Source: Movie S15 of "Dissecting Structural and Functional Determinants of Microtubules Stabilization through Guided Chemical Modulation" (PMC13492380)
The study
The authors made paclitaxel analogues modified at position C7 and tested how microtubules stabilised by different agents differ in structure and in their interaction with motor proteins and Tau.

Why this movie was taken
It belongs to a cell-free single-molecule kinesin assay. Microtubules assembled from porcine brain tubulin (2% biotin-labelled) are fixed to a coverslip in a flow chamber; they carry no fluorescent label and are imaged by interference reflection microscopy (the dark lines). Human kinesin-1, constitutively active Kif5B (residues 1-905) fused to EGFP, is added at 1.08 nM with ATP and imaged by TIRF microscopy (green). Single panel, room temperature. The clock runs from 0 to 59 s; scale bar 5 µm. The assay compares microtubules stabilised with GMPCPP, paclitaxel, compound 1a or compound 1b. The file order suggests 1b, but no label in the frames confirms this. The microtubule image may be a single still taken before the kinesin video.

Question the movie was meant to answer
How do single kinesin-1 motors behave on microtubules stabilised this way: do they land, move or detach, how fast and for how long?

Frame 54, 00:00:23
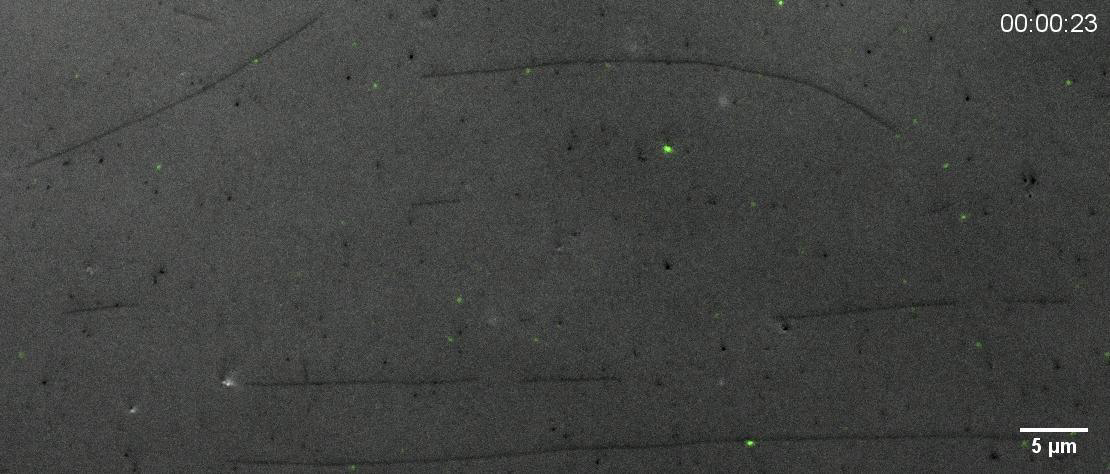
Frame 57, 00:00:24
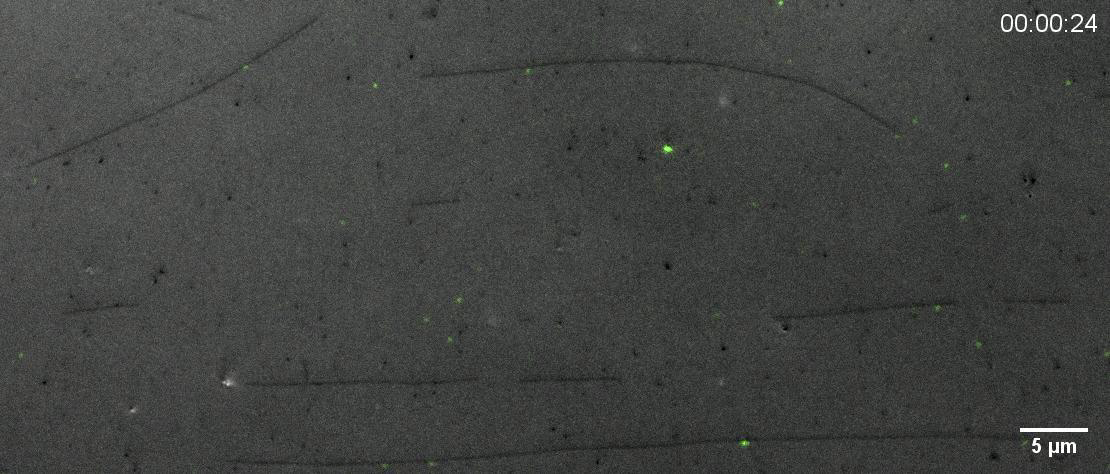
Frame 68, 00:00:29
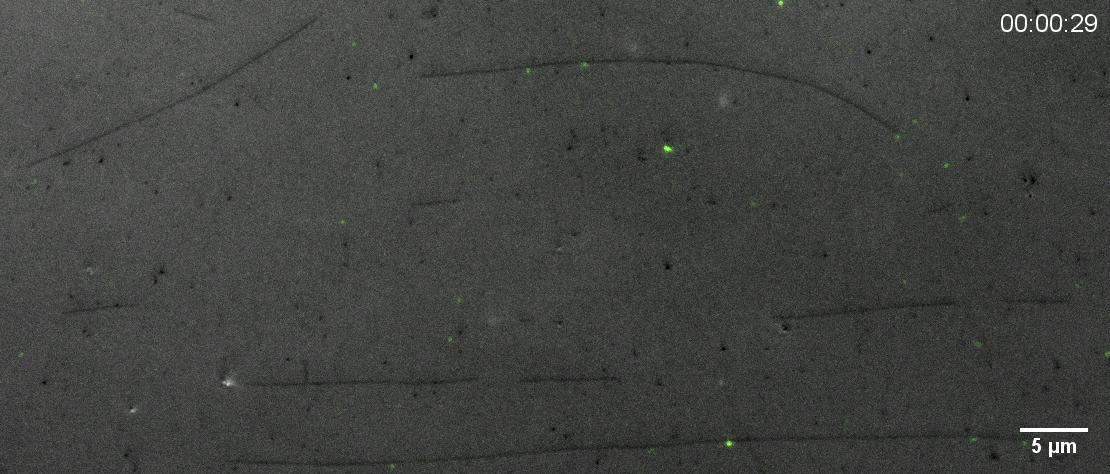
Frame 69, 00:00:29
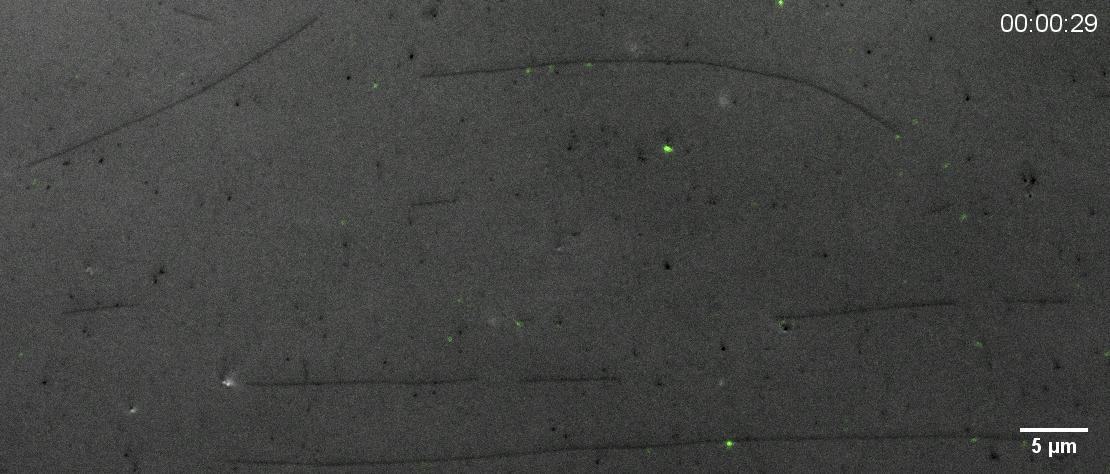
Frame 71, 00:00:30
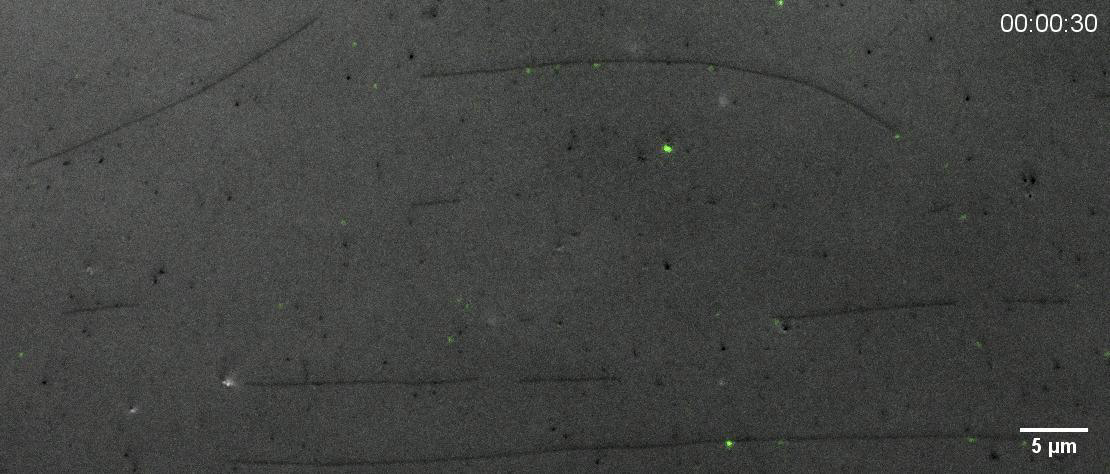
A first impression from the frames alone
A multi-motor kinesin cluster halts for over 20 s without letting go, then restarts in its original direction. Seen: a signal about four times a single walker lands at about 23 s, advances until about 27 s, stays at one place until about 50 s, then moves on the same way and stops again near 58 s. Single motors on other tracks, and earlier on this one, kept walking meanwhile, so ATP was not limiting. Known from other work (PMC5347089): multi-kinesin cargos tended to pause at microtubule defects while single motors dissociated there. Inference: some dimers keep the cluster bound while one is caught by a lattice fault, a glass contact or an inactive head, and the catch can be reversed. The switch from a very long arrest to ordinary movement is the clearest unexplained event in the movie.

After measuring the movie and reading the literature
Bright kinesin spots stall, then walk on
A bright spot of kinesin motors walking along a microtubule stopped for about 22 seconds and then walked on the same way; across two movies such long stops were found mostly in bright, probably multi-motor, spots and almost never in dim ones.

What cannot be settled comes first: the movie does not show how many motors are in the spot, nor what stopped it. Bleaching steps are hidden by saturation and compression, and no other motor crosses the stopping point during the minute.

What is seen is firm. A bright kinesin spot lands on the lowest microtubule at ~23 s, walks left at ~380 nm/s, stands still for ~22 s (fitted slope -0.9 ± 0.4 nm/s), walks on the same way at ~450 nm/s and stops again at the end. It is present in every frame, its image block keeps changing, and a dim motor on the same track walks at ~560 nm/s meanwhile. Spot exchange, frozen compression, creep and lack of ATP are therefore excluded.

Is this special to bright spots? My first reading was no, because some stalled spots in the sister movie (file 009) looked dim. Counting went against that. Among automatically linked moving fragments, stops of 10 s or more occur in 2 of 5 bright and 0 of 23 dim in the main movie, and 4 of 13 bright and 1 of 90 dim in the sister movie. Two of the six bright cases may be wrongly linked to static spots. The dim stop on B2 belongs to a track that was bright earlier, and the single dim case, B5, starts where two walkers converge. This favours the first reader's idea that several motors keep a caught spot attached. It does not prove it: dim spots stay only a few seconds, so long stops in them would be missed, fragments are not independent, and the brightness cut was set after the fact.

The lattice-fault part is weaker. A dark thickening lies ~1 µm before the stop and was walked through. In the sister movie one dim motor passed a former stopping point without stopping. A contact with glass or an inactive head within an aggregate fits as well; both are inference.

The source paper's kinesin passages and supplement do not mention stops or bright clusters; traces were drawn as straight lines. The Figure 3 images could not be viewed. The nearest opened paper, PMC5347089, already reports pausing of many-motor cargos at defects and of 7 of 61 single motors; PMC6139881 models much shorter inactive states. What remains is the length, 10-30 s, and the restart in bead-free bright spots in two movies: a modest new case of known multi-motor pausing, and a reminder to treat bright spots apart from single motors in such assays.

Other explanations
1. Lattice fault at the stop. For: defect pausing by many-motor cargos is known (PMC5347089); IRM thickening on this microtubule. Against: the thickening lies at x~740-750, ~1 µm upstream, and the spot walked through it; in other6 one dim fragment on B6 passed the earlier stop (x=213 to 301, over x=294) after the bright spot had left. At x=729 itself no other motor crosses in the minute, so this site is untested. 0.25.
2. Stopping is a property of any single motor, brightness only lets one watch longer. For: the visibility bias above; 7 of 61 single motors paused in PMC5347089. Against: 0 of 23 dim fragments in the main movie stop even 4 s. 0.25.
3. Microtubule end or overlap at the stop: IRM line continues both sides. 0.05 for the main event; plausible for the A2 second stop.
4. One spot leaves and another lands: continuous in all frames. <0.02.
5. Codec freeze or drift: block changes and other spots move. <0.02.
6. ATP shortage: a motor on the same track walks at ~560 nm/s during the stop (frames 62-93). <0.02.
7. Steady creep: slope -0.9 ± 0.4 nm/s. <0.02.

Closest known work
PMC5347089 (opened; Gramlich 2017). Same: kinesin-1 in vitro; the authors recall that cargos with many motors (~8) pause at defects while few-motor cargos fall off, and 7 of 61 single motors paused somewhere without preference for annealed sites. Differs: beads or single motors and known defects; here soluble bright spots, no known defect, drug- or nucleotide-stabilised unlabelled lattice. Left as new: only the 10-30 s length and restart in spots without a bead, in two movies.
PMC6139881 (opened in passages; Rank and Frey 2018). Same: temporary inactive state, others jam behind. Differs: modelling with ~0.12 s inactive times, about 100 times shorter.
PMC7873188 (abstract only): vesicles pause at microtubule ends; resembles the A2 end stop only.

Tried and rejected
First claim, that dim single motors stop as the cluster does: narrowed after counting. Drift from the fixed bright spot: wrong coordinates were used, so not measured; static tracks look vertical by eye. Seeded tracking jumped to neighbouring static spots on B1, B3 and B4; not used. Bleaching-step counting abandoned for saturation and block compression. Automatic links may split or merge tracks, and several fragments can be one spot; the brightness cut of 25 was chosen after seeing the data and brightness was not corrected for uneven illumination. Stabilisers could not be compared.

